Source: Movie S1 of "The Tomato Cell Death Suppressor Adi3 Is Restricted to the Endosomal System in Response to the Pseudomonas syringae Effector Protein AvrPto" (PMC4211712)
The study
Adi3 is a kinase that suppresses cell death in tomato and needs to enter the nucleus to do so. The authors express fluorescently tagged Adi3 in protoplasts (wall-less cells) from tomato leaves and compare its location with markers of cell compartments.

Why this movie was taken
It is a time-lapse companion to the still images of cells co-expressing two constructs. GFP-Adi3ΔT-loop (green) is Adi3 lacking the T-loop extension, the region that holds its nuclear localization signal. 2xFYVE-DsRed (red) binds phosphoinositide-3-phosphate and is used as a marker of endosomal vesicles. Four panels show the same field: green top left, red top right, grey transmitted-light view bottom left, green-red merge bottom right (channels inferred from the colours). Coloured arrows mark matching positions in all panels; the paper does not explain them. 10 frames, 30 s each, about 5 min; no clock is printed. Scale bar 20 µm.

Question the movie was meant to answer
How do the positions and movements of the green and red signals compare over time?

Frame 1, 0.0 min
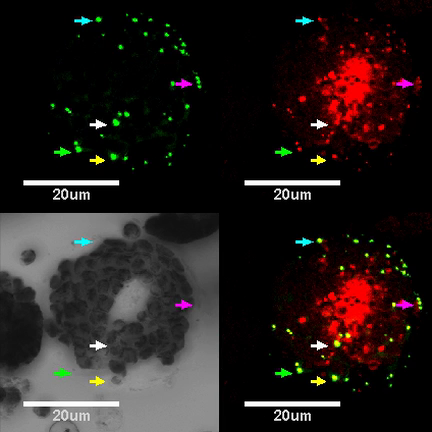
This is a wall-less tomato leaf mesophyll cell, about 30 µm across, its thin cytoplasm crowded with chloroplasts around a paler central region that could be vacuole or nucleus. Adi3 normally restrains cell death from inside the nucleus. Without its T-loop extension, Adi3 lacks the nuclear localization signal, so the experiment asks where the excluded kinase goes. 2xFYVE-DsRed binds PI3P, a lipid that in plants is found chiefly on late endosomes, with a smaller pool at the trans-Golgi network [PMC8395082]. In living plant cells, myosin motors on actin carry such organelles; if both proteins sit on one vesicle, they should travel together.

At this moment GFP-Adi3ΔT-loop is concentrated in a few dozen bodies of roughly 1 µm or less, mostly in the peripheral cytoplasm, with little diffuse signal and no filled nucleus. About nine in ten of the rim bodies also carry FYVE signal, against roughly one in ten expected if the same bodies were scattered around the rim, so chance overlap is unlikely and the truncated kinase probably sits on PI3P-bearing endosomes. The overlap is one-sided: many FYVE bodies lack Adi3, as does most of the large FYVE mass over the chloroplast-free centre and neighbouring chloroplasts, perhaps clustered endosomes or accumulated reporter. Faint FYVE-channel haze may be chlorophyll autofluorescence, since a neighbouring cell shows it too. One frame cannot exclude bleed-through or organelles held closely together.

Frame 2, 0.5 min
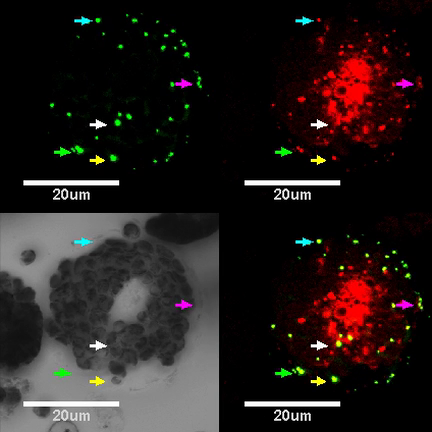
The Adi3-bearing bodies mostly stay tethered or jostle locally, while a few shift further, and where a body can be followed its FYVE signal goes with it. Beside the green arrow, two separated bodies draw together into a tight group of at least three, and the FYVE spots there rearrange too. At the opposite edge of the cell from the magenta arrow, a close pair becomes a single spot in both channels, through fusion, overlap or one leaving focus. Bodies near the upper right edge appear displaced by about 1.6 µm and one on the lower rim by about 2 µm, though 30 s gaps make their identities uncertain. A doubly labelled body beside the yellow-arrow body is no longer seen, having moved, joined it or left focus.

The chloroplasts scarcely move, so the cell is not simply drifting; the endosomes probably move individually on actin. Net shifts are far below the 0.6–1.5 µm per second reported for tobacco leaf organelles [PMC4591342], which suggests confinement or brief, unsampled runs. This matching movement supports shared vesicles, but GFP bleed-through would produce it too. Discrete FYVE bodies such as the one left of the central mass lack Adi3, so PI3P alone probably does not recruit the kinase.

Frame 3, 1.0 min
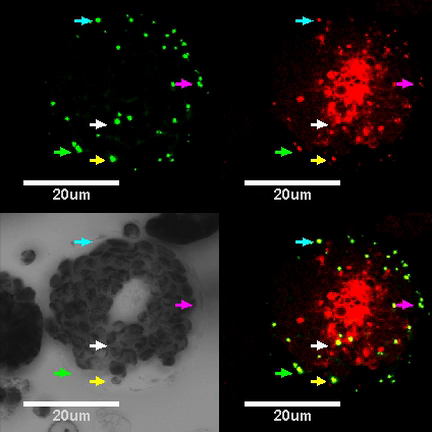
A FYVE-bearing patch clears from the cell edge by the magenta arrow, while the row of three Adi3 bodies there stays with small FYVE spots still matching it. FYVE signal in this stretch falls by about two thirds with almost no change in Adi3. The patch was probably a separate Adi3-poor compartment that moved or left focus; it shows that FYVE near a body need not belong to it.

Elsewhere Adi3-bearing bodies keep making short, independent moves, and FYVE goes with those that can be followed. The group beside the green arrow has opened into a short row, with the FYVE spots rearranged to match, so its earlier tightening was clustering without complete fusion. The lower-right edge trio also rearranges, while the bodies at the cyan, white and yellow arrows barely move. This mix fits local tethering with occasional actin-based transport, though confined diffusion could explain the smaller shifts. The single spot opposite the magenta arrow has stayed single, which slightly favours fusion over brief overlap.

FYVE brightness relative to Adi3 differs among bodies even at the outer rim, where FYVE background is nearly absent. Bleed-through alone should give a steadier ratio, although brighter Adi3 bodies do tend to carry more FYVE, so some contribution remains possible. The central FYVE mass remains Adi3-poor.

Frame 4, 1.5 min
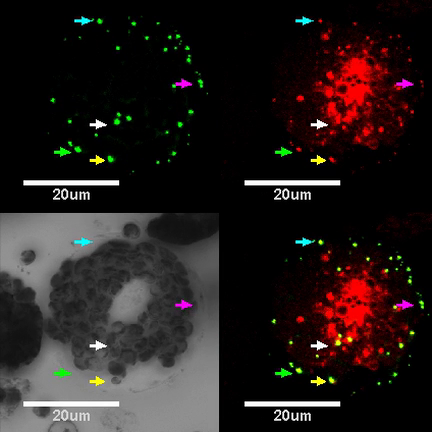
Many endosomes at the cell's rim now shift together, so the earlier emphasis on independent movement needs softening. Along the upper right edge, several Adi3-bearing bodies move about 1 µm clockwise. Others along the top, left and lower margins make smaller shifts in the same sense. The group by the white arrow and most chloroplasts barely move, so whole-cell rotation is unlikely. Slow flow of the outer cytoplasm, perhaps actin-driven, could explain the pattern.

Local movement continues on top of this drift: the row by the green arrow separates into a larger body and a smaller outer one, and the lower-right trio rearranges again. FYVE signal follows the traceable rim bodies, consistent with shared vesicles, although common flow would also carry closely attached organelles together. Inside the cyan-arrow region, a large FYVE body without detectable Adi3 rounds up and appears displaced by about 1 µm, so mobile FYVE-positive organelles do not all carry Adi3.

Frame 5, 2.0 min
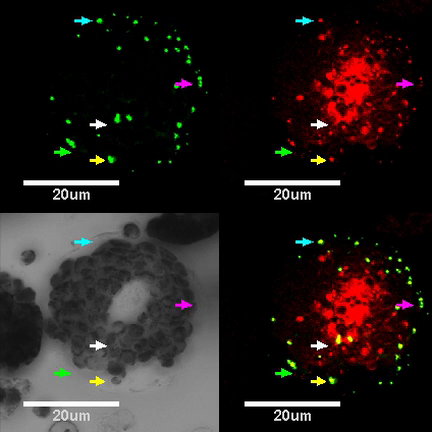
The Adi3-bearing endosomes regroup rather than keep circulating. Beside the green arrow, the larger body travels about 1.5 µm or slightly more to rejoin its smaller neighbour, and its FYVE signal makes the same move. This group has now gathered, opened and gathered again, which fits repeated contact or shared actin tracks better than fusion. By the white arrow, two Adi3 bodies close up into one elongated shape, probably pressed together since no rounded product is visible; FYVE cannot settle this so close to the bright central mass.

The clockwise flow I suggested earlier is not sustained. Bodies along the upper right edge slow to about 0.2–0.6 µm in mixed directions. On the lower right, one body moves about 0.7 µm the opposite way and another, further down the rim, probably about 1.5 µm, each with a FYVE spot at its new position. Intermittent, local actin-based movement now looks likelier than a steady stream. These contrary moves strengthen the case for shared vesicles over common flow, though bleed-through remains possible. The cyan-arrow region's large Adi3-poor FYVE body shifts too.

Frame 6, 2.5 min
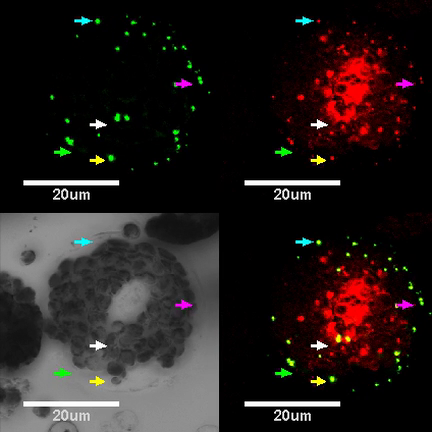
Adi3-bearing endosomes gather into tighter groups, and one makes a clear local run. On the lower right rim, a bright body appears to travel about 1.7 µm clockwise to join the trio there, with FYVE signal present at its new position. Bodies along the top, including the one by the cyan arrow, slip about 0.4 µm the other way while the chloroplasts stay put. Opposed movements argue further against one circulating stream and fit short, separate actin-based runs.

The groups by the green, white and yellow arrows all become more compact, and the row of three at the cell edge by the magenta arrow closes to two as its total Adi3 signal falls by nearly a fifth, so overlap or loss of focus may contribute. By the white arrow the elongated shape shortens, so fusion there is more plausible than I suggested, though stacking or a turn in depth would look the same.

A doubly labelled body appears inside the top rim, from an unsampled run or from another focal plane. Adi3 and FYVE signals still move together where traceable, and the central FYVE mass remains Adi3-poor.

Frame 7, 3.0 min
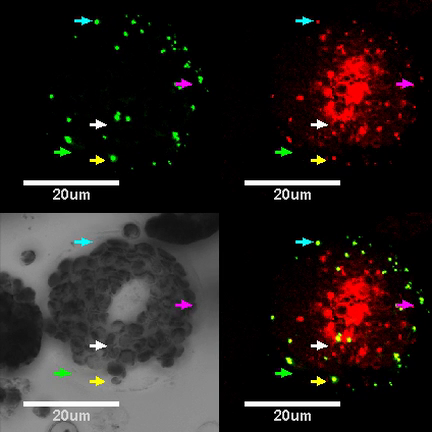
Adi3-bearing endosomes continue to cluster and shuffle locally, and FYVE signal follows the moves that can be traced. A small body between the green and white arrows shifts about 1.3 µm toward the yellow arrow. The yellow-arrow body and one on the left margin each move about 0.4 µm with their FYVE spots. The lower-right group tightens as its innermost bright body closes in by about 0.8 µm, again in both channels. Chloroplasts hardly move, so short actin-based runs and tethering remain the likeliest explanation.

By the white arrow, a small lobe reappears beside the compact body, so the fusion I favoured last time now looks less likely than bodies pressed together or stacked in depth.

Two small FYVE spots without detectable Adi3 appear along the lower rim, having moved there or come into focus. Adi3-poor FYVE organelles therefore occur in the outer cytoplasm too, which strengthens the idea that PI3P alone does not recruit the truncated kinase.

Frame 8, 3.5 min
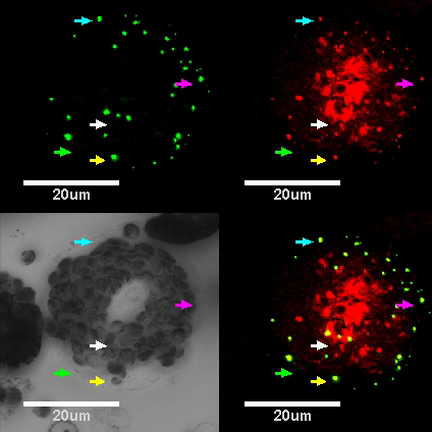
Several tightly packed endosomes now separate, so earlier clustering looks like reversible contact. By the white arrow, the large Adi3 body appears to run about 2.4 µm along the edge of the central FYVE mass, leaving its small lobe behind. That split argues against the fusion I considered earlier. The runner still carries FYVE signal, though the nearby mass blurs this comparison.

The lower-right trio and a cluster above the magenta arrow also open out, whereas the rim row at the magenta arrow is now one compact spot. The cyan-arrow body moves about 0.9 µm clockwise, reversing its earlier slip, while a left-margin body goes about 0.6 µm the opposite way; FYVE makes the same move in both. With chloroplasts nearly still, this fits short actin-based runs after release from tethers, and shared vesicles, though bleed-through is not excluded.

The two Adi3-free FYVE spots on the lower rim are no longer visible, having moved or left focus. The large discrete FYVE bodies that stay free of Adi3, such as the one left of centre, are stronger evidence that PI3P alone does not recruit the kinase; the central mass could be accumulated reporter.

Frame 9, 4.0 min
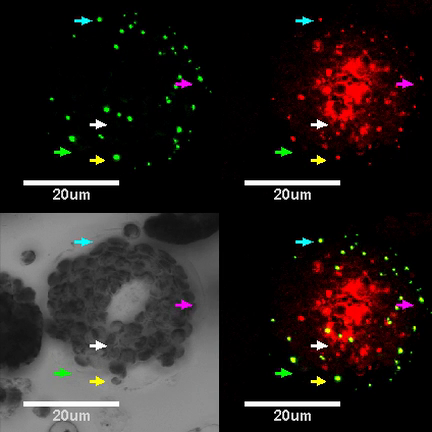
Adi3-bearing endosomes disperse further, through short moves in different directions, and their FYVE signal goes with them. On the lower right, the bright body of the former trio moves about 1.4 µm away from two nearly stationary partners, and its FYVE spot makes the same shift. A lower-rim body goes about 1.2 µm clockwise, while those by the green and yellow arrows go 0.9 and 0.5 µm the other way, all in both channels. With the chloroplasts nearly still, this again fits local actin-based runs from reversible contacts rather than a common stream.

The cluster above the magenta arrow breaks up. One body probably moves about 2 µm inward, arriving with FYVE signal where there was none before, though its identity is uncertain across 30 s. Between the white and yellow arrows, a single body becomes a close doublet by separation, a new neighbour or a turn in depth.

The cyan-arrow region's large Adi3-poor FYVE organelle shifts about 1.5 µm toward a fainter FYVE patch and looks broader and rounder with a dimmer interior, suggesting a vacuole-like compartment, a ring of vesicles or two bodies pressed together. Its independent move shows that FYVE organelles without Adi3 also travel. Bleed-through remains untested.

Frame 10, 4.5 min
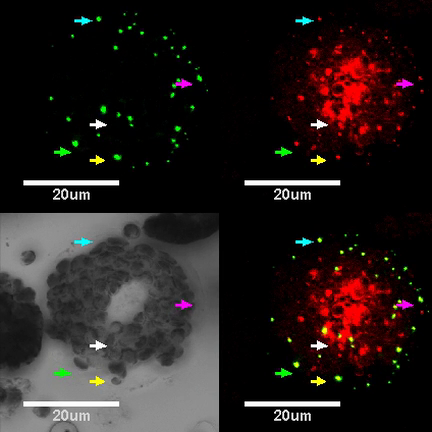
The Adi3-bearing endosomes keep up their short, individual moves. Beside the green arrow, the large body goes about another 1.2 µm in roughly its previous direction, and its FYVE spot makes the same shift. The body by the white arrow edges about 0.7 µm further from its former lobe, while the doublet between the white and yellow arrows is single again, so its pairing was brief. The chloroplasts barely move, which still favours intermittent actin-based transport.

Near the magenta arrow, the Adi3 body that had probably moved inward shifts about 0.7 µm further, and its FYVE signal leaves the old site and appears at the new one. That shared step supports one vesicle carrying both signals. The cyan-arrow region's Adi3-poor FYVE body travels about another 1.6 µm the same way, still without Adi3; it stays broad but no longer has a dim interior, which weakens my vacuole-like reading.

Over the movie, traceable Adi3 bodies mostly moved with FYVE, supporting residence on a subset of PI3P-bearing endosomes. Discrete FYVE bodies that stay Adi3-poor suggest PI3P alone is insufficient; bleed-through controls are not shown here.

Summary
Adi3 normally restrains cell death from the nucleus. In this protoplast, Adi3 without its T-loop extension remains in a few dozen small cytoplasmic bodies, with no filled nucleus at any time. Most carry 2xFYVE-DsRed, the PI3P reporter, so they are probably endosomes. They lie mainly in the outer cytoplasm. A large FYVE mass over the chloroplast-free centre and adjoining chloroplasts stays mostly Adi3-poor.

The bodies jostle, cluster and separate. Groups rearrange from 0.5 to 1.0 min, when an Adi3-poor FYVE patch also clears from the edge by the magenta arrow. Many rim bodies drift clockwise at 1.5 min, and this drift breaks up by 2.0 min. Clusters tighten at 2.5–3.0 min and many open at 3.5–4.0 min, with steps up to about 2.5 µm per 30 s, far below usual plant streaming speeds [PMC4591342]. Chloroplasts move little, so the cell is not simply drifting. Intermittent actin–myosin transport between tethered pauses is the likeliest mechanism, but confined diffusion could explain smaller steps. The cell stays intact, although five minutes cannot reveal whether nuclear exclusion affects survival.

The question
Partly answered. Some 83–95% of rim Adi3 bodies carry FYVE in each frame, against about 12% when their positions are rotated around the cell, so chance overlap is very unlikely. Many FYVE structures lack Adi3. The green-arrow body is the best example of shared movement: both signals go about 3.4 µm away by 3.5 min and come back to within about 1.4 µm of the start by 4.5 min, their centres staying about 0.1 µm or less apart. The cyan- and yellow-arrow bodies keep their FYVE partners throughout. The white-arrow body is less conclusive because the FYVE mass is close. This supports residence on a subset of PI3P-bearing endosomes. FYVE/Adi3 ratios differ among similarly bright bodies, which argues against GFP bleed-through alone, but brighter Adi3 bodies carry more FYVE, so a contribution is not excluded. Nor are overexpression effects or tightly attached neighbours: in Arabidopsis roots, trans-Golgi and PI3P-bearing compartments can travel together for a while [PMC8395082]. 30 s gaps leave some identities uncertain.

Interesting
1. Adi3 and FYVE divide unequally. A large FYVE body left of centre lacks Adi3 throughout, and another below the cyan arrow moves more than 3 µm from 3.5 to 4.5 min without it. A dim Adi3 body at the upper left rim has almost no FYVE at first and only weak signal from 2.0 min. Adi3 may mark one endosomal stage or need a second binding partner. The mismatch is clear for FYVE-only bodies, weak for the dim one. Rab5/Rab7 and trans-Golgi markers, single-label controls and wortmannin would test this.

2. The central FYVE mass contains one larger dark void that persists and smaller ones that rearrange; a lower hollow seems to coincide with a rounded chloroplast. The mass could be clustered endosomes, vacuolar membrane or accumulated reporter. The voids are clear; the identity of most is unknown. Tonoplast and nuclear markers, z-stacks and a PI3P-binding-dead FYVE would distinguish these.

3. Adi3 bodies gather and part, and the green-arrow body travels out and most of the way back. The three bodies at the cell edge by the magenta arrow close into one spot by 3.5 min and stay so, but their total Adi3 signal falls, so fusion, overlap and loss of focus are all possible. This suggests mostly reversible contacts or reused actin tracks. I am moderately confident in reversible clustering, less so in the mechanism. Faster 3D imaging with an actin marker, latrunculin and photoconvertible Adi3 would test transport and content mixing.

